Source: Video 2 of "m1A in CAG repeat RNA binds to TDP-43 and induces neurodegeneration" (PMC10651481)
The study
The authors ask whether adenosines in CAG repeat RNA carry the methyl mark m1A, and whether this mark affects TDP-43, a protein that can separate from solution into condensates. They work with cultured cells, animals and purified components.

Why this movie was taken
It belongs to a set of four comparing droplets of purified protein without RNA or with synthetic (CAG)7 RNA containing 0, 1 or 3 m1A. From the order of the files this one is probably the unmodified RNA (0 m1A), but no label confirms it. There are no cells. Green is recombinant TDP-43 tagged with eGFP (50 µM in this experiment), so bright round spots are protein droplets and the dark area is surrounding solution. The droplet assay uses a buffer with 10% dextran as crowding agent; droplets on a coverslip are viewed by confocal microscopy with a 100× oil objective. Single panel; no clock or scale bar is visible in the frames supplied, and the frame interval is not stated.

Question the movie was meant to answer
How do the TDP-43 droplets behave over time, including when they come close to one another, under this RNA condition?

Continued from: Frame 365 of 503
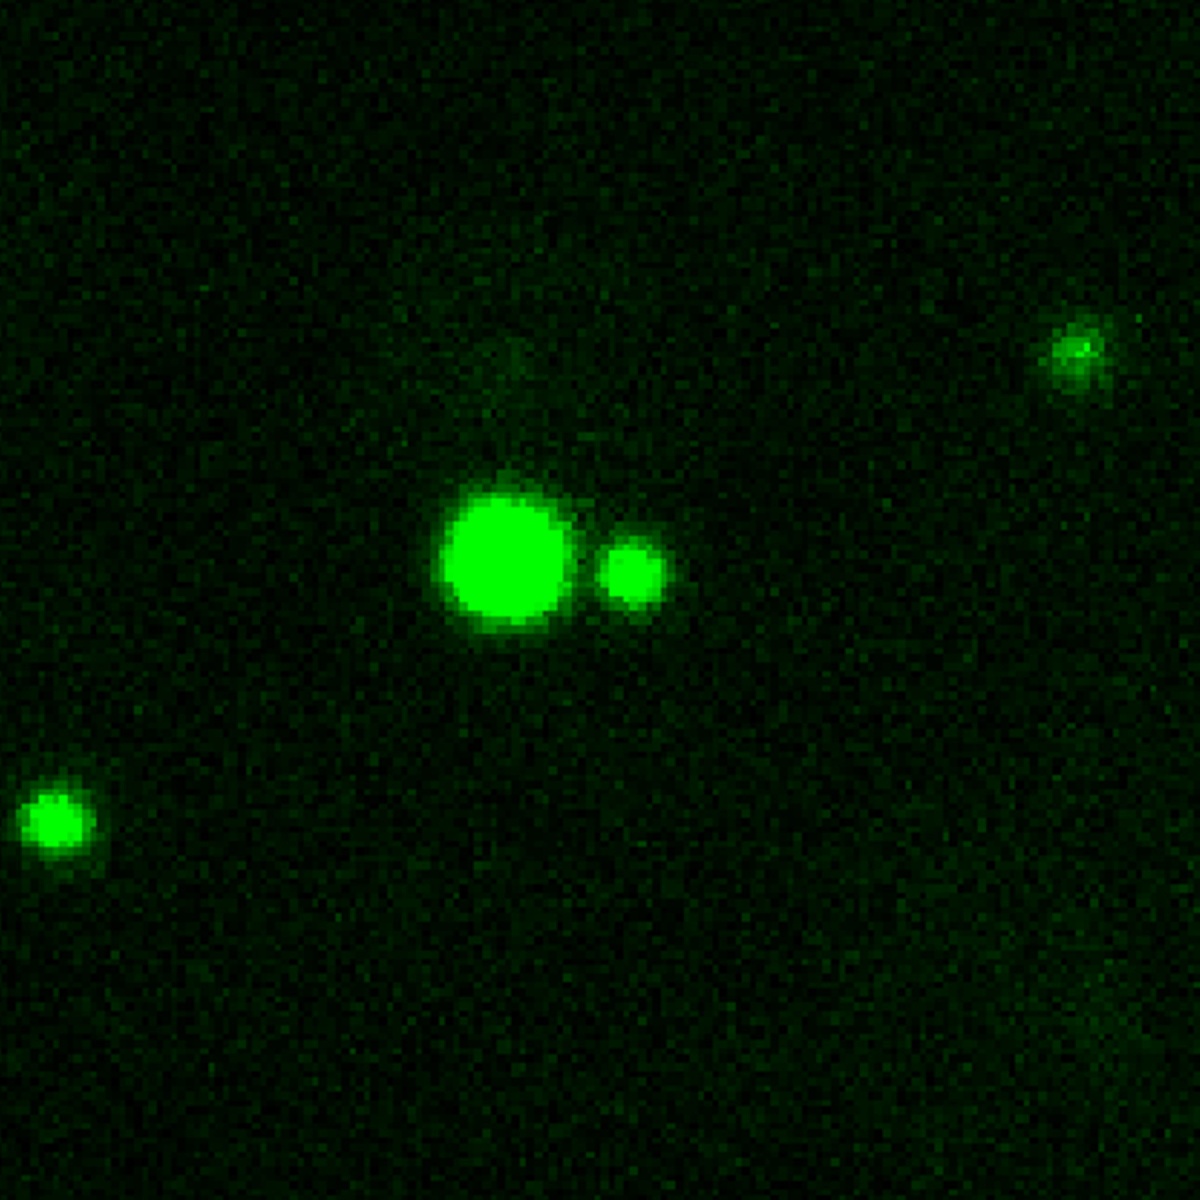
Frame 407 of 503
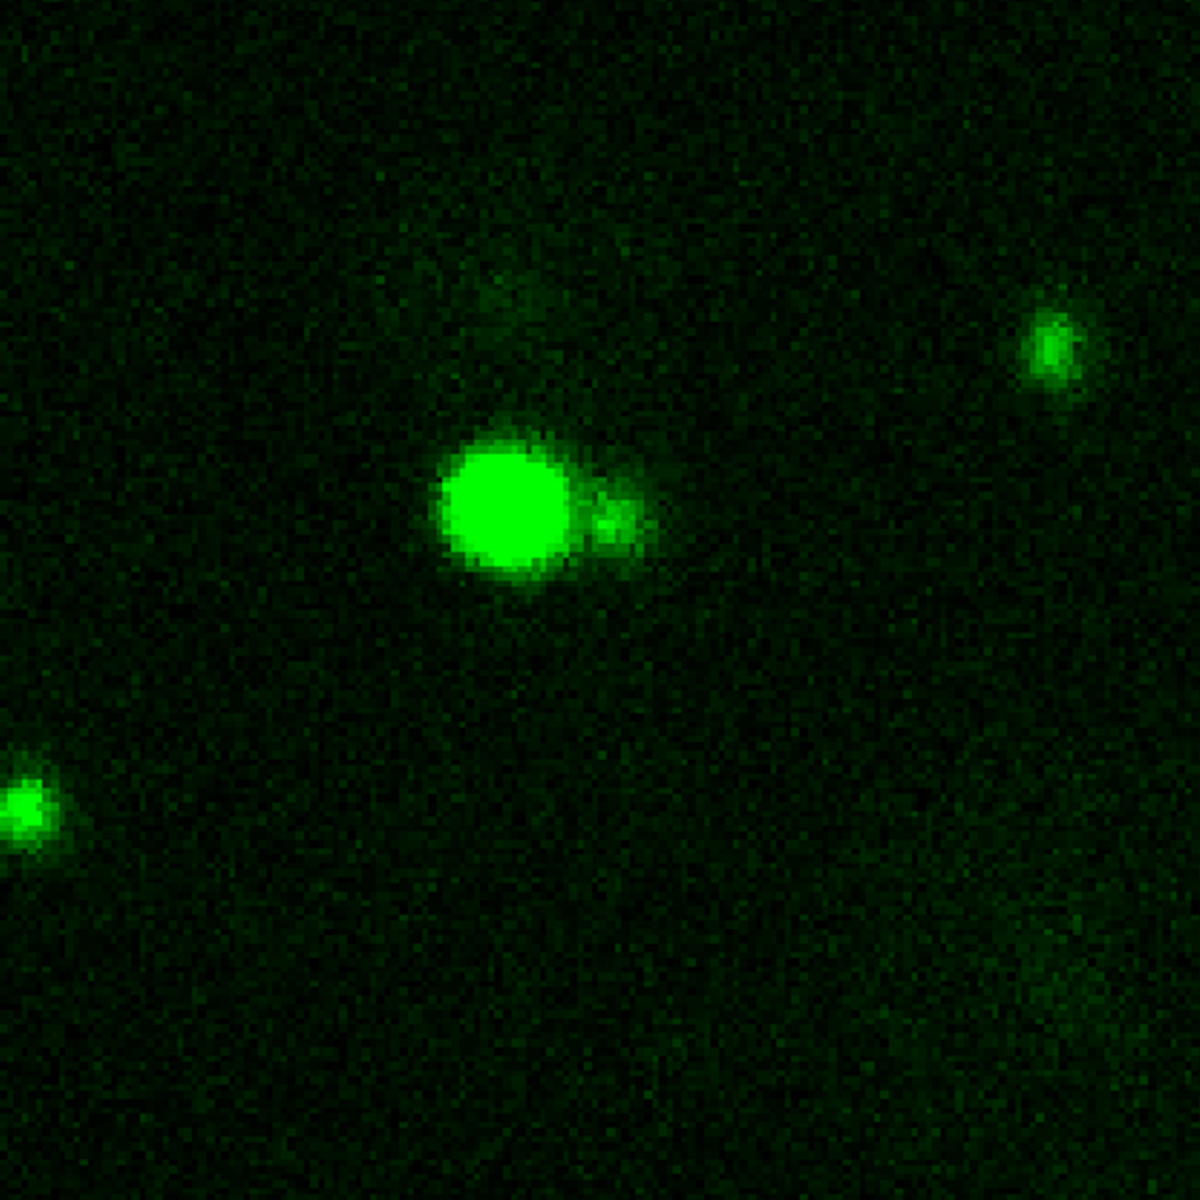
The small TDP-43 droplet has moved in toward its large neighbour while fading stepwise, most likely because it is sliding above or below the focal plane; the two have not visibly fused. Their projected centre-to-centre distance fell steadily by nearly a fifth, while the line joining them swung roughly ten degrees and largely returned. A small sphere moving around a large one out of plane would shorten this distance even if their surfaces came no closer, and Brownian motion could drive it.

The fading could instead mean that protein is draining into the large droplet, by a hidden junction or through solution. The large droplet shows no clear growth, but the small one holds too little volume for that to decide. Its blurred edge and the lack of a broad neck favour defocus.

Signal now fills much of the gap, so contact is possible, but blur overlaps there too. The large droplet looks slightly stretched, as do the outer ones, which fits motion during scanning. Its liquid or gel state remains untested.

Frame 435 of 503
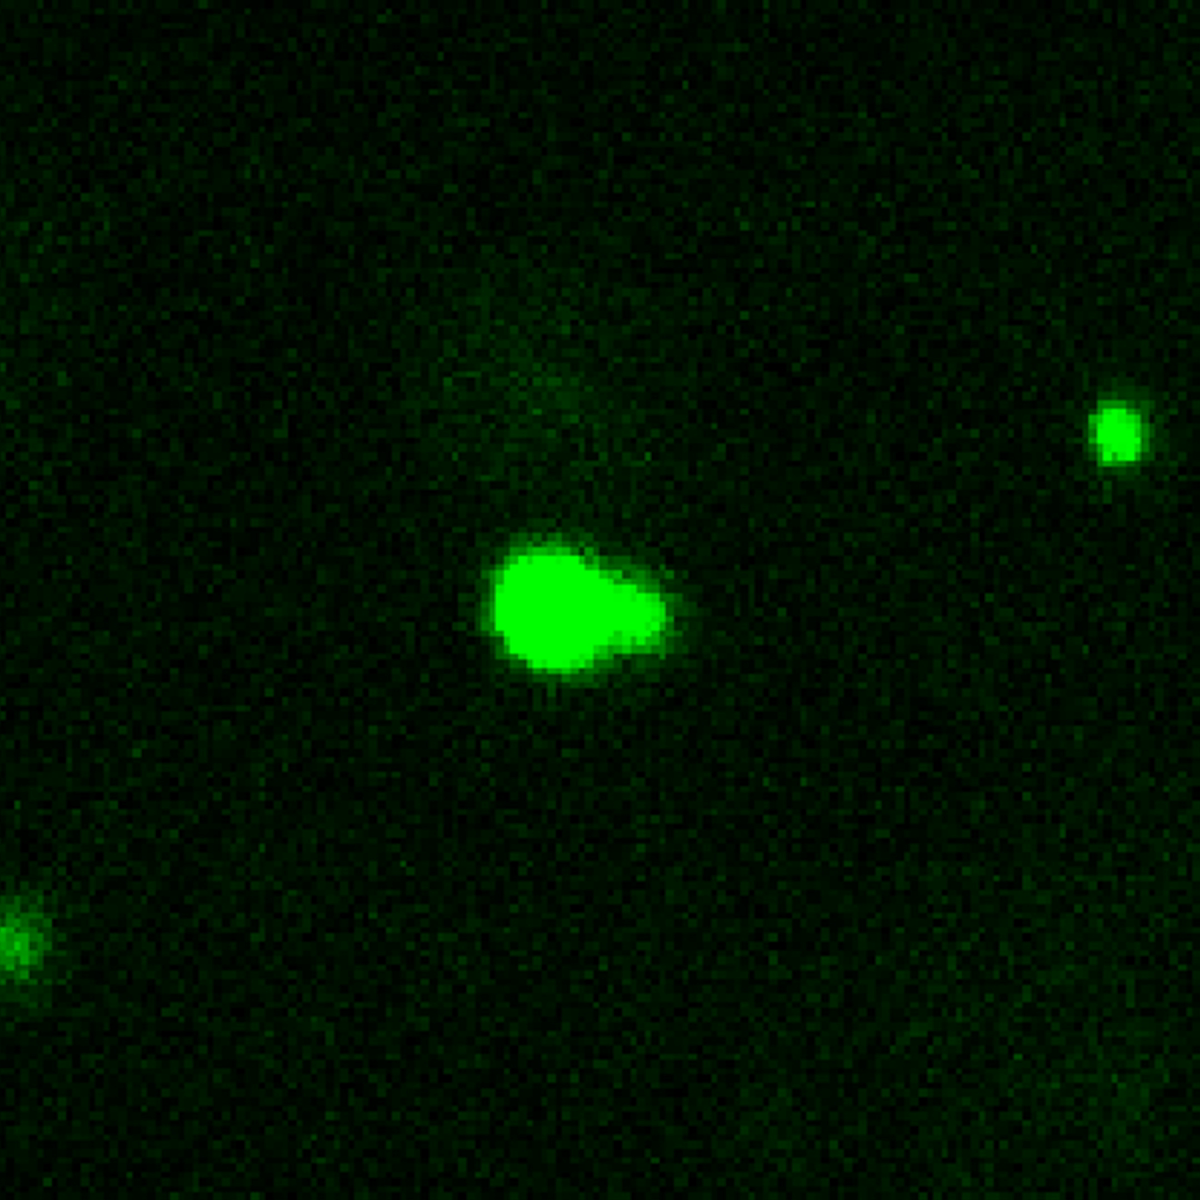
The small TDP-43 droplet now forms one continuous bright body with its large neighbour, the strongest evidence of contact so far. The dark gap closed by frame 421, leaving a pear-shaped outline with a broad junction, as early liquid fusion would produce once protein flows into a neck and surface tension widens it.

By frame 435, however, the small lobe still projects and its shoulders look slightly more pinched. A liquid pair should instead shorten toward a sphere, so the expected rounding is not visible yet. Fusion may be slow because the condensate is viscous, or partly gel-like droplets may have stuck. The small droplet could also overlap the large one at another height, with saturated signal hiding the boundary.

The small lobe has brightened again, which supports my earlier defocus reading and argues against its protein having drained away. Whether the pair rounds up or separates should help decide between these.

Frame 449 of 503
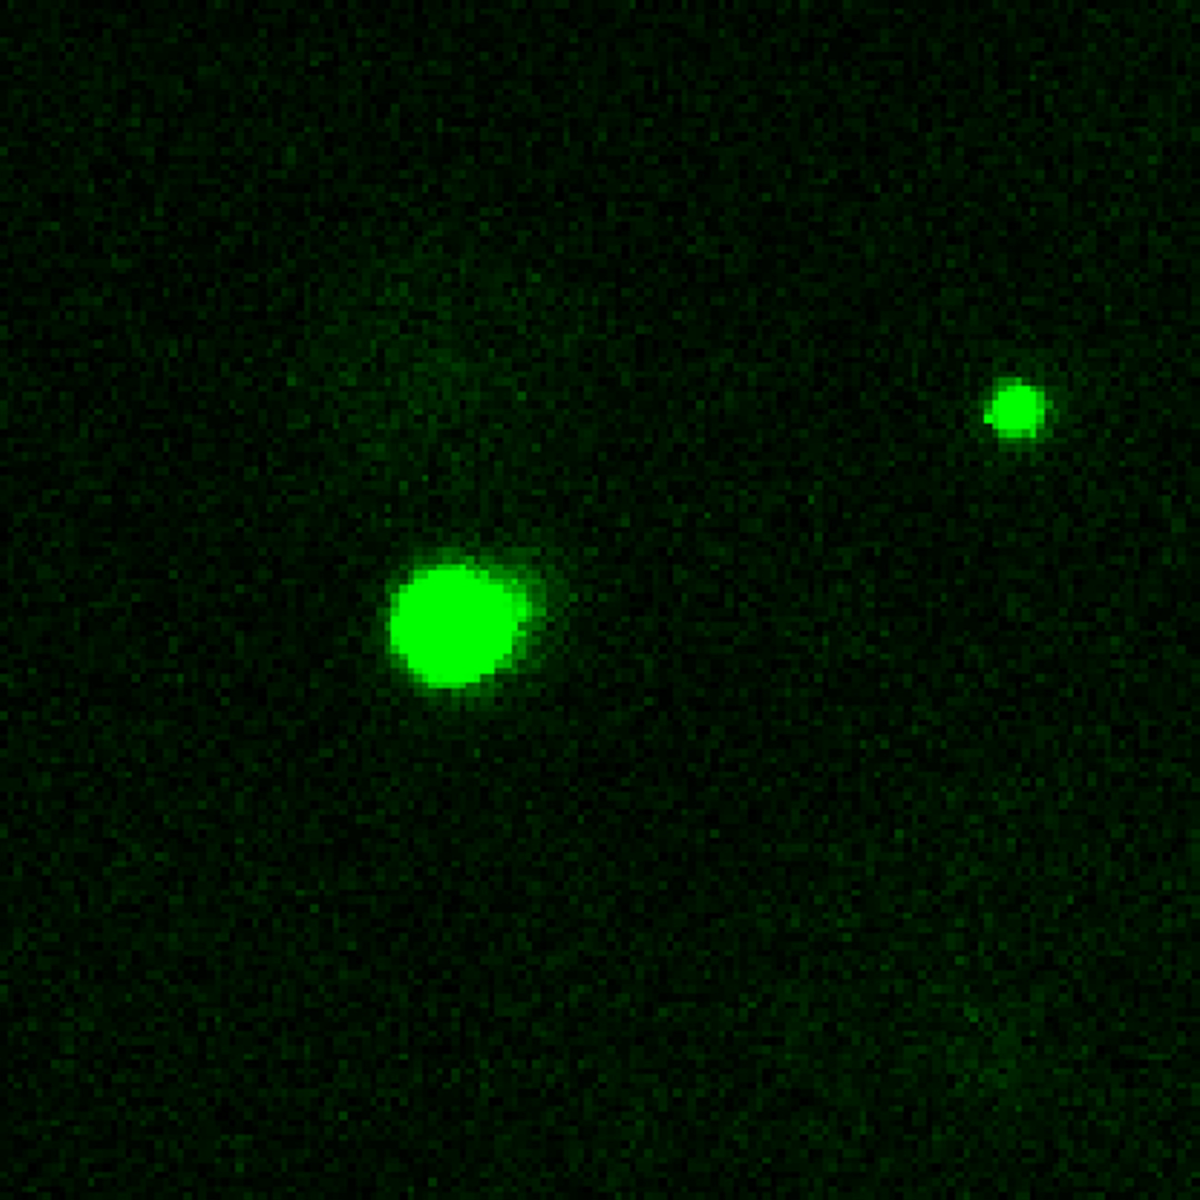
The small TDP-43 droplet has largely disappeared into its large neighbour's outline, as expected if the two are fusing as liquids and surface tension is rounding the joined body. Its long axis shortened by roughly a fifth, and the projecting lobe is reduced to a low shoulder. This weakens the gel-like sticking I considered last time, because a set doublet viewed side-on should have kept its length.

Fusion is still not proven. A dim, lopsided halo remains on the shoulder side, and the shoulder has turned by roughly 20–25 degrees around the large body, so the small droplet may instead have moved out of focus above or below it, or a stuck pair may have tipped. The main body is not clearly wider across the former joint, but the small droplet's volume should widen it by only a few percent, too little to decide.

A lasting round outline would favour liquid fusion; a returning lobe would favour overlap or tilting.

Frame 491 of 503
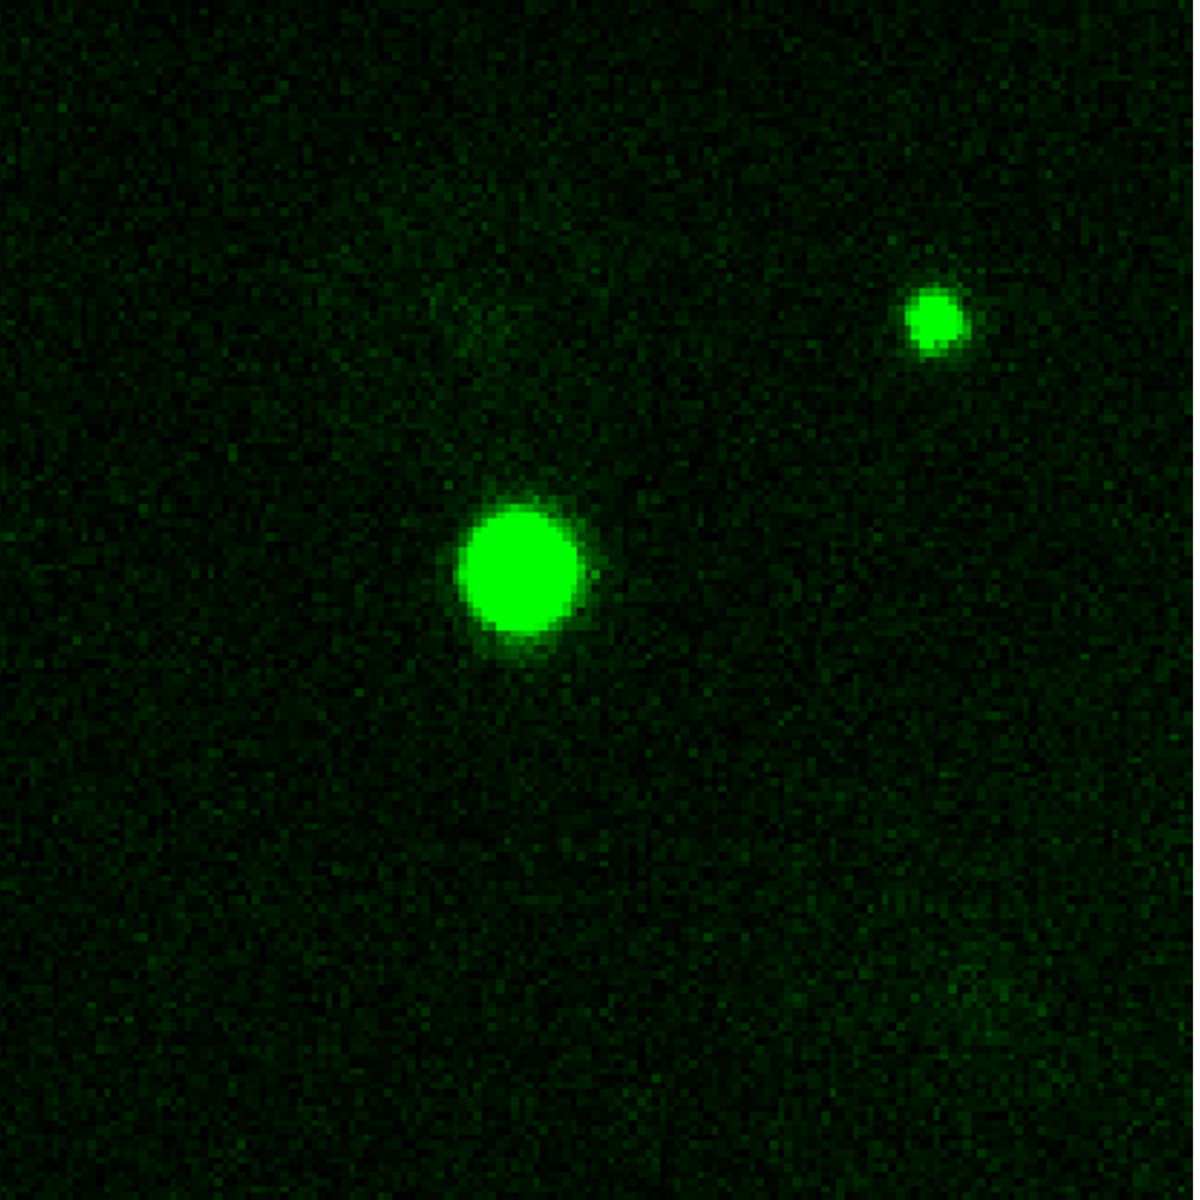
The large TDP-43 droplet now looks round and the small one no longer shows as a lobe, as a completed liquid merger would leave them, although fusion is still not proven. The lobe looked slightly more pointed at frame 463, but the joined outline did not stretch out again: its long axis stayed about a fifth shorter than at frame 435 and then fell further. The ratio of long to short axis went from about 1.2 at frame 463 to about 1.05 at frames 477 and 491. Surface tension pulling a fluid pair toward a sphere would give this progression, whereas a set doublet seen side-on would have kept its lobe.

Tilting is the main alternative. The lobe swung 40–50 degrees around the large body in one recorded step before frame 463, against 13 degrees at most per step while the pair was separate. A small droplet passing over or under the large one would swing fast in projection and could now be hidden. The faint lopsided halo at frame 491 could be that droplet out of focus, but it is only slightly more uneven than the halo seen when the two were plainly apart. The large droplet has not clearly widened, yet the few percent expected would be lost in focus changes.

Meanwhile the other in-focus small droplet came about a fifth closer, moving partly against the large one's drift, through Brownian steps or uneven flow.

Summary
Purified TDP-43 separates here into dense eGFP-bright droplets and a dilute surrounding phase. From other work, multivalent contacts between TDP-43 molecules hold such droplets together; dextran favours demixing. The unlabelled RNA's contribution is invisible here. The file holds each recorded image for about 14 frames, so its 503 frames contain only 35 different images, and fast events fall between them.

From frame 1 to about 365, a large droplet and a smaller one wandered as near neighbours. Their spacing repeatedly shrank and grew as shared drift, uneven flow and probably Brownian motion moved them. They came closest in this period around frames 295–309, then separated by frame 323 with no drawn-out neck.

By frame 407 the small droplet dimmed and moved inward in projection, probably leaving the focal plane. By frame 421 the two formed one bright pear-shaped outline. It was still elongated at frame 435 (long axis about one and a half times the short one), had shortened by about a fifth by frame 449, kept a low shoulder that swung around the body at frame 463, and was nearly round at frames 477 and 491. The small droplet most simply merged into the large one, though it may instead sit hidden above or below it.

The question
The movie answers the question partly. These TDP-43 droplets stay round, move freely and can come close repeatedly without visibly fusing (frames 43, 239 and 309, with separation at 99 and 323). The last encounter, frames 421–491, looks like liquid fusion: a continuous body shortens to a near-circle and no second droplet comes back. It is not proof. The shoulder's 40–50 degree swing in one step fits tilting, the added volume would widen the large droplet by only about 5 percent, which focus changes hide, and only two recorded images follow the rounding.

Sibling movies show both outcomes. In Videos 1 and 3 pairs merge and round up, and in Video 3, where the partners are alike in size, the final droplet is clearly wider. In Video 4 a blurred droplet overlaps its neighbour in projection and then reappears as a separate body. The bright, compact lobe at frames 421–435 is more like the mergers, but the dimming at frames 393–407 resembles the overlap. With RNA conditions unlabelled and one encounter per movie, no effect of RNA or m1A can be concluded.

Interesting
First, the pair stayed close through the first 26 recorded images without visible fusion. Weak depletion attraction may hold the droplets close while a buffer film, surface charge or RNA-rich surface delays contact; a height offset could explain it too. Confidence: low. Test with fast three-dimensional imaging, labelled RNA, and varied salt and dextran, or push droplets together with optical tweezers.

Second, the line joining the pair turned by roughly 60° in one net direction between frames 1 and 351, while spacing stayed within about 17 percent below and 25 percent above its average. This could be rotational diffusion of a loosely bound pair, or local shear. The turning is clear; its cause is not. Track many pairs in three dimensions in a sealed chamber alongside inert beads.

Third, the large droplet shows no clear growth between well-focused views before the last encounter (frames 113 and 379), suggesting slow protein exchange between droplets of different size, or too short a recording. Confidence: low, because focus and saturation limit sizing. Measure volumes over hours without saturation, and use FRAP for internal mobility and exchange with solution.

